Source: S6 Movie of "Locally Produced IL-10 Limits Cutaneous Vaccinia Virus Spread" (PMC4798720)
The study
The authors infect the ear skin of mice with vaccinia virus (VV) using a bifurcated needle, and ask which cells make the cytokine IL-10, where they are, how they behave, and what IL-10 does during the infection.

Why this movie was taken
It is part of the description of IL-10-producing cells in living skin. It shows the ear of an anaesthetised IL-10gfp reporter mouse 6 days after infection, with no transferred T cells. Green is GFP, reporting IL-10 expression (it does not by itself identify cell type); hairs are also autofluorescent and lie within black follicles. Magenta (pseudocoloured) is nuclear-targeted BFP made by the virus VV-NP-S-BFP, marking infected cells. Blue is collagen (second harmonic signal), marking dermis. Single panel; each frame is a maximum intensity projection of a multiphoton z-stack. The printed clock runs from 00:00 to 18:00 min over 10 frames, about 2 min apart. Scale bar 50 µm.

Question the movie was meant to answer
Where are the IL-10gfp+ cells relative to virus-infected cells, and do they move or stay still over this period?

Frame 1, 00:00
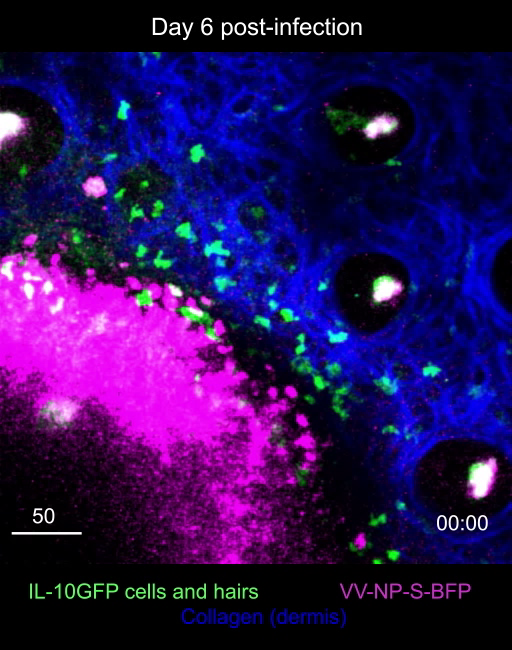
Six days into infection, vaccinia has built a dense focus in the ear skin, and IL-10-expressing cells are gathered mostly around its edge. Vaccinia spreads largely from cell to cell; in mouse ear skin it replicates in epidermal keratinocytes, and some recruited monocytes also become infected (PMC10734417). Infected cells make viral BFP in their nuclei. Here that signal merges into a nearly continuous mass, breaking into separate infected cells at the margin, with one isolated infected-looking spot beyond it.

IL-10 generally restrains inflammation, limiting tissue damage but potentially also antiviral defence. Its producers can be T cells or myeloid cells, and GFP alone cannot say which. The GFP+ cells form a loose band, mostly within about 100 µm of the focus, among dermal collagen and in the collagen-poor strip beside it. Several sit around a round collagen-poor pocket near the isolated spot. A minority overlap infected cells: about four along the rim and a group of about five just inside the focus. In a companion three-dimensional view from this study, the infected layer lies superficial to the GFP+ cells and collagen, so overlap in a projection can be stacking and proves neither contact nor co-infection. Bright spots inside follicles are hairs.

GFP+ cells are not evident farther inside; they may be truly excluded, or hidden by intense BFP and poor light penetration. The dim inner area could likewise be dead tissue or lost signal.

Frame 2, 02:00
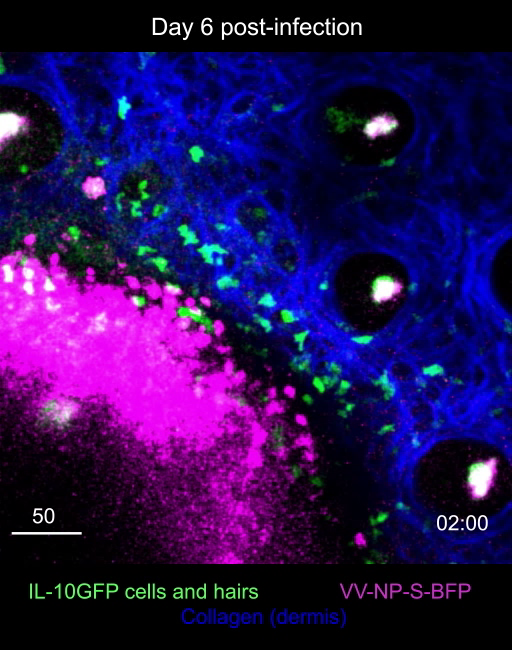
The IL-10-expressing cells are alive and actively remodelling their shape, but over these two minutes most stay near where they were. Beside the focus, several GFP+ cells lengthen, bend or put out short protrusions and shift by only a few micrometres, while follicles and the isolated infected spot hold position, so sideways tissue drift does not explain it. This probably reflects actin-driven probing of the surroundings, common in myeloid cells and T cells alike, so it does not identify them. One cell near a follicle may have travelled about 17 µm, but with two minutes between frames its identity is uncertain.

The infected focus does not visibly advance, as expected if viral spread takes hours. Along its lower side, toward the lowest follicle, the infected cells keep their places but their BFP already dims somewhat, more likely through a change in depth or signal than through cell death at this speed. The GFP+ group overlapping the focus changes shape too, suggesting live cells within, above or below it. The GFP+ cell at the infected rim looks smaller, either by contracting or by moving partly out of view.

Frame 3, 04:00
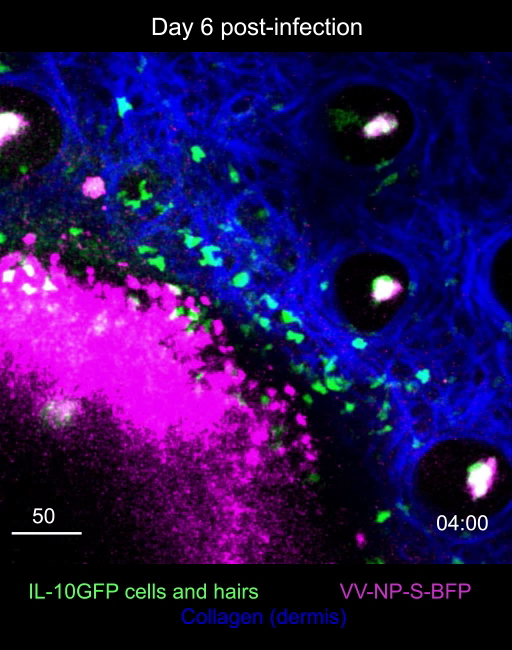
The IL-10-expressing cells keep probing, and most remain in the band beside the focus rather than streaming into it. Along the infected margin, one GFP+ cell draws out a thin, curved tail while a branched neighbour pulls in to a compact shape. In the dermis, an elongated cell near a follicle rounds up, and another appears to move about 7 µm. Such cycles of extension and retraction fit actin-driven searching with little net travel, though each cell could have made an unseen excursion between frames.

Two GFP+ bodies become evident in the dermis, one beside the upper follicle. Two minutes is too short to switch on and mature GFP, so these cells probably crawled in from another depth or became better sampled.

At the rim, the overlapping GFP+ cluster rearranges, and small gaps among the infected cells become clearer. This could reflect cells squeezing through, but depth or signal changes could also produce it; it does not show infected cells being killed. The isolated infected spot stays put.

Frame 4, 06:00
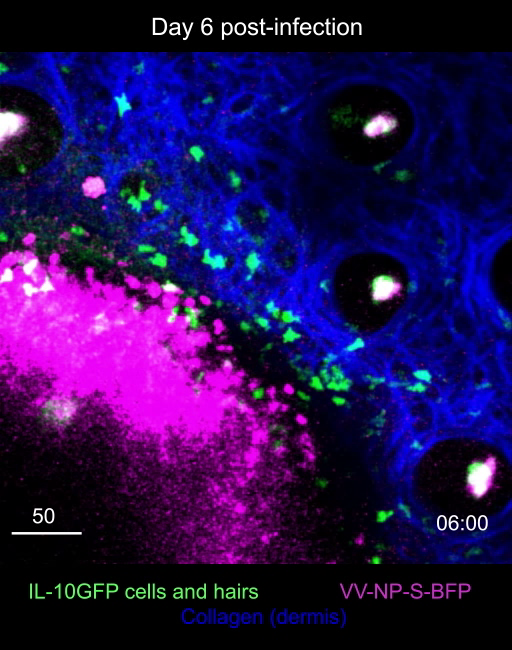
The IL-10-expressing cells now differ in how they move: most probe in place, while a few seem to crawl. The clearest candidate was a rounded GFP+ cell in the dermis just outside the focus. It is gone from that spot, and a cell with a thin tail pointing back there lies about 15 µm deeper in the collagen, away from the virus. If it is the same cell, it averaged roughly 7 µm/min, within the range reported for T cells and some myeloid cells, and the tail fits a trailing uropod. So IL-10 producers need not be heading for infected cells.

Nearby cells stay put but become star-shaped, and one beside a follicle stretches out along the collagen. In the cluster farther along the band, GFP turns lacy, probably from branching or overlapping cells; fragmentation is possible but unproven.

At the rim, GFP+ cells still overlap infected ones and reshape with little net travel. The focus neither advances nor clearly shrinks.

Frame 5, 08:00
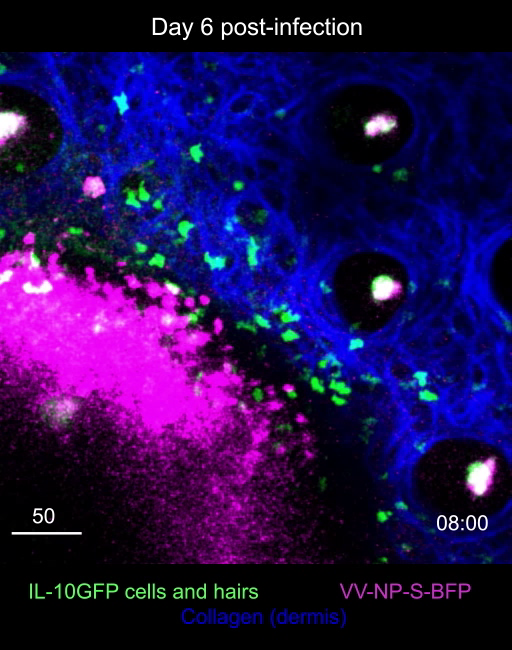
One IL-10-expressing cell now appears to make a short approach to an infected cell. At the outer rim, an elongated GFP+ cell lying a little apart is replaced by a compact one about 8 µm closer, abutting a BFP+ nucleus. If it is the same cell, this is local crawling at about 4 µm/min; whether it touches, senses or suppresses anything there is unknown. Its rounded GFP+ neighbour among the infected cells stays put.

The lacy GFP+ cluster along the band resolves into several compact, intact-looking bodies, favouring branched, overlapping cells that retracted over the fragmentation I considered. Elsewhere in the dermis, the cell beside the middle follicle shortens and another shifts several micrometres, so movement still has no shared direction toward virus.

GFP overlapping the upper rim shrinks and rearranges, through movement in depth or reshaping. Infected spots fade in the dim lower area, but patchy sampling there cannot be told from cell loss, and the main margin holds.

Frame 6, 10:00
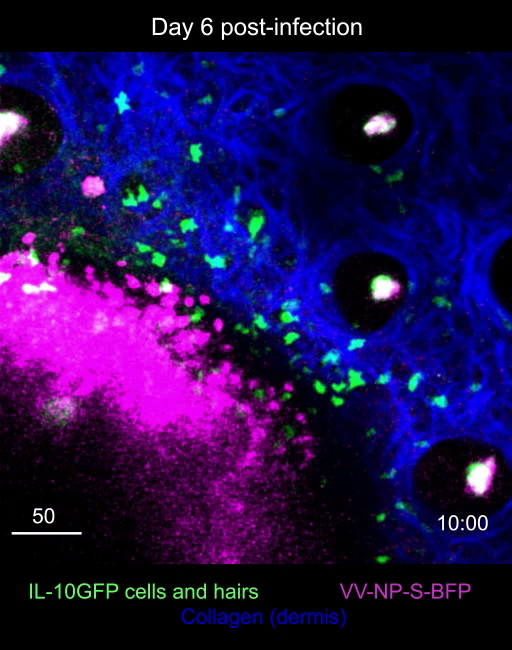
Movement among the IL-10-expressing cells stays mixed, and the largest apparent step again leads away from virus. In the dermis, an elongated GFP+ cell gives way to a bright, teardrop-shaped one about 18 µm farther from the focus, its tapered end pointing back to faint GFP at the old site. If it is one cell, it crawled at roughly 9 µm/min, led by a broad front. However, a dim GFP+ body already lay near the new site, so a second cell rising into view is equally plausible. Close by, the cell that became evident at 04:00 goes the other way: it narrows and slips about 6 µm toward the focus, bringing its shift since then to about 14 µm. Farther along the band, a star-shaped cell appears beside the compact group, probably from that group or another depth, and two neighbours near the lower follicle separate.

The compact cell that approached an infected nucleus moves a few micrometres on, staying beside it, but both its GFP and the nucleus's BFP weaken. Shared fading fits a change in depth or signal better than an effect of one cell on the other. The GFP+ cell overlapping the rim contracts in place. The upper infected margin shows no clear advance or loss, while the lower margin continues to fade.

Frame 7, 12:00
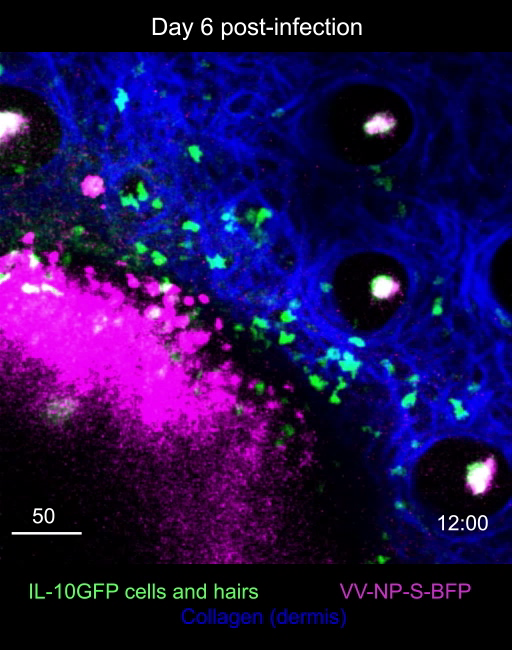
Crawling among the IL-10-expressing cells looks intermittent, with no shared heading toward virus. Beside the lower follicle, two GFP+ cells are replaced by cells about 14 µm away in diverging directions. In the band, the large star-shaped cell apparently shifts about 11 µm farther into collagen, toward a cell that lies beside the middle follicle. If identities hold, these are 5–7 µm/min. The suspected fast mover, teardrop-shaped at 10:00, is now lobed and only about 5–8 µm farther on, so it seems to have slowed while reshaping rather than stopped. Two compact bodies in the band are joined by a thin GFP+ neck, either one stretched cell or two touching.

Just inside the focus, two joined GFP+ signals begin to part as one draws out along the infected tissue, consistent with a live cell moving there.

At the lower rim, the compact cell beside the infected nucleus is now barely detectable, and the nucleus itself is faint. Their joint loss argues for falling depth or signal there, so it does not show that the cell left. Another GFP+ cell near the margin also fades as strong GFP–BFP overlap appears about 30 µm away among infected cells. One cell could have entered, but that would need about 15 µm/min; separate depth shifts are at least as likely.

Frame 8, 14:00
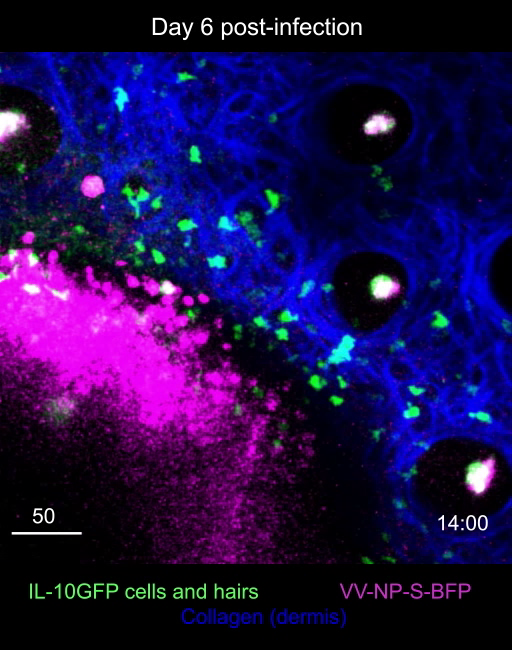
The IL-10-expressing cells keep crawling and pausing, and the clearest steps still lead through dermis rather than into the focus. In the upper band, a GFP+ cell apparently shifts about 14 µm away from virus, its thin tail pointing back. Beside the lower follicle, another is replaced by an elongated cell about 17 µm away. If identities hold, these cells made 7–9 µm/min, a pace that fits amoeboid crawling. The star-shaped cell and the cell beside the middle follicle, separate two minutes ago, are now one large blocky GFP+ mass between their old sites, most simply two cells that have come together or overlap.

At the rim, GFP now almost fully overlaps one infected nucleus that it covered only partly two minutes ago. The cell may have slid over or under that nucleus, or may itself be infected; the projection cannot say. The overlap that appeared deeper at 12:00 has already dimmed, which gives little support to lasting entry and fits depth or signal changes better. Just inside the focus, the elongated GFP+ signal separates fully from its neighbour and shifts about 6 µm along the infected tissue, so some movement occurs there too. The outer infected cells of the upper margin hold, but most along the lower margin are now faint, together with other signals in that region, so this need not be infected-cell loss.

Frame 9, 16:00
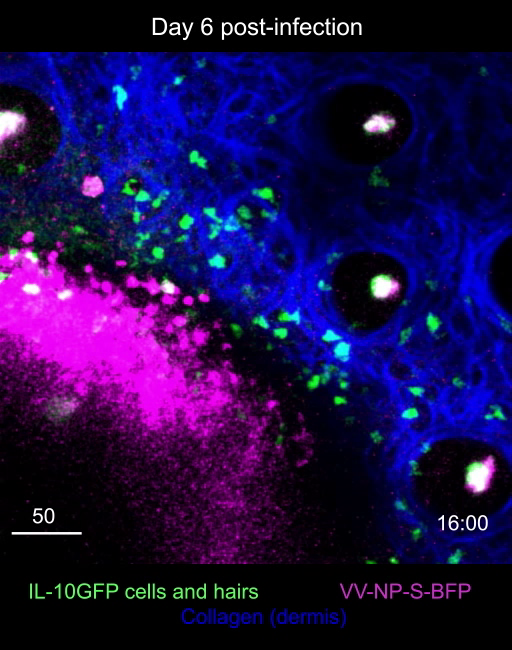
The IL-10-expressing cells keep reshaping and separating, again mostly within dermis and without a shared heading toward virus. In the band, the blocky mass beside the middle follicle resolves into two GFP+ bodies about 14 µm apart. Two cells were visible there before the mass formed, so a brief meeting or overlap of two cells explains this better than division. Nearer the upper focus, a long, branched GFP+ cell becomes evident beside one that dims, through extension or arrival from another depth. In a neighbouring group, one GFP+ cell curves around a small dark space as its former companion's trailing strand separates. That space is what remains of the round collagen-poor pocket these cells have surrounded from the start, so the cell is probably bending along an existing tissue gap.

At the rim, GFP still coincides with the same infected nucleus, making this a more stable association than the brief overlaps elsewhere, though co-infection and stacking remain unresolved. Just inside the focus, the elongated GFP+ signal pulls in its rear and becomes compact while its front stays put or creeps forward, consistent with slow crawling by a live cell. The outer cells of the upper infected margin hold, but gaps widen behind them and the lower margin is nearly dark. Collagen meanwhile fills the pocket from its sides, which suggests that the imaged depth is slipping deeper and losing the superficial infected layer.

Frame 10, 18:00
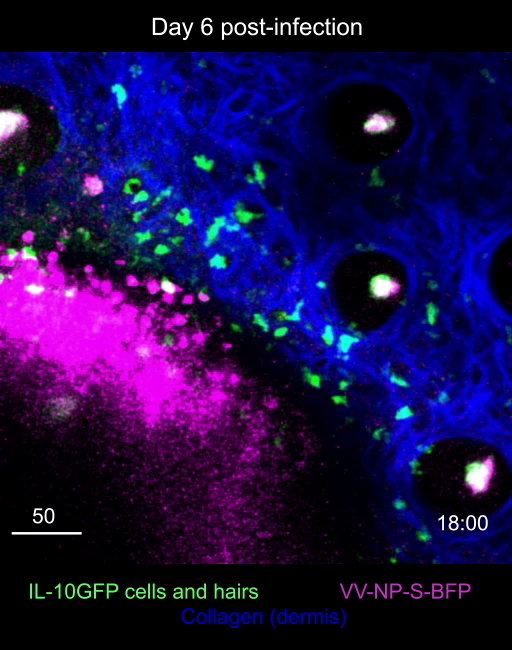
The IL-10-expressing cells end the recording as they began, motile around the infected focus with no collective advance into it. In the upper dermis, a GFP+ cell is replaced by a branched one about 14 µm farther from virus, while a dim neighbour becomes bright and pointed. If identities hold, the first crawled at about 7 µm/min and the second probably rose into better view. Another upper dermal cell, almost still until 14:00, has now shifted about 9 µm in four minutes, so a stationary cell can start moving. Two nearby bodies now form one elongated signal, by stretching or overlap. The cell that curved around a dark space now nearly encircles it. Because that space is the remnant of a collagen-poor pocket present from the start, the cell is more likely lining a tissue gap than holding a vacuole or engulfing another cell.

At the rim, GFP still covers the same infected nucleus, and a little now edges another, while faint GFP appears deeper among infected cells. Entry remains possible, but depth shifts or co-infection are not excluded.

Over 18 minutes, then, these cells mostly probe and crawl locally beside infected tissue, with few stable overlaps. The outermost infected cells of the upper margin hold their places, but the tissue behind them thins and the lower margin has faded almost completely, probably in large part through loss of depth or signal. The movie cannot show what the cells' IL-10 does.

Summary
Six days after infection, vaccinia occupies a dense skin focus, and IL-10-expressing cells gather in the collagen-poor strip and dermis around it. IL-10 generally restrains inflammation, but this movie shows no effect of it. Companion movies from this study are titled as showing IL-10gfp+ T cells, but GFP here does not say whether the producers are T cells or myeloid cells.

At 00:00 most GFP+ cells lie within about 100 µm of the infected margin. They reshape throughout, probably by actin-driven probing, and some crawl. One upper dermal cell keeps nearly the same position from 00:00 to 14:00, then shifts about 9 µm by 18:00. Other apparent steps, such as those at 10:00, 14:00 and 18:00, cover 14–18 µm. Matches between frames remain uncertain. No collective advance into the focus appears.

The outermost infected cells of the upper margin largely persist. The lower margin fades from the first interval onward and is almost gone by 18:00, and the focus thins behind the upper rim. Hair-like signal and GFP in that region fade too, so this need not mean infected cells died.

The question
The movie answers it partly. Location is fairly clear: most visible GFP+ cells lie beside the focus, about 40–45 throughout, while a minority overlap it, and those fall by roughly half as the focus signal fades. In a companion three-dimensional view the infected layer lies superficial to the GFP+ cells, so overlap here may be stacking, and cells hidden inside by bright BFP or depth could be missed.

Motility is also clear as a mixture. Nearly all evaluable cells change shape, some stay within several micrometres, and others apparently crawl at about 4–9 µm/min. In another inflamed mouse ear model, 83% of transferred Th1 cells averaged over 2 µm/min (PMC7393769), so such crawling fits T cells without identifying them. Direction is not shared. If successive matches hold, one dermal cell travels about 75 µm net away from virus from 04:00 to 18:00, whereas a neighbour slips about 14 µm toward it from 04:00 to 10:00. A GFP+ cell just inside the focus also creeps along it from 10:00 to 18:00. Two-minute gaps and projection leave individual tracks and the moving fraction uncertain. Contact and infection status are not resolved.

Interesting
1. GFP coincides with one infected nucleus at the rim, almost fully from 14:00 to 18:00, and a GFP+ cell partly overlaps BFP at about that place from the start. This could be an infected IL-10 producer, engulfed infected material or stacked cells. The overlap is clear, its cause is not. Single-plane z-sections with a membrane marker, or sorting GFP+ cells and testing for viral transcripts, would help.

2. Several GFP+ cells border a round collagen-poor pocket from 00:00, and one nearly encircles what remains of it by 18:00. They may be lining a tissue gap, such as the tip of a follicle or a vessel; engulfment or a vacuole is less likely because the space was there first. Confidence in the pocket is high, in its identity low. Vessel and epithelial markers with faster z-stacks could identify it.

3. BFP+ spots disappear along the lower margin. Infected cells may be dying or shedding, but a hair-like structure within the focus fades with them while collagen fills the pocket nearby and collagen brightness elsewhere barely falls. A slow slip of the imaged depth into the dermis is the likeliest explanation, with bleaching or cell loss as possible additions. Longer imaging with a death dye, depth correction and a stable reference label would test this.

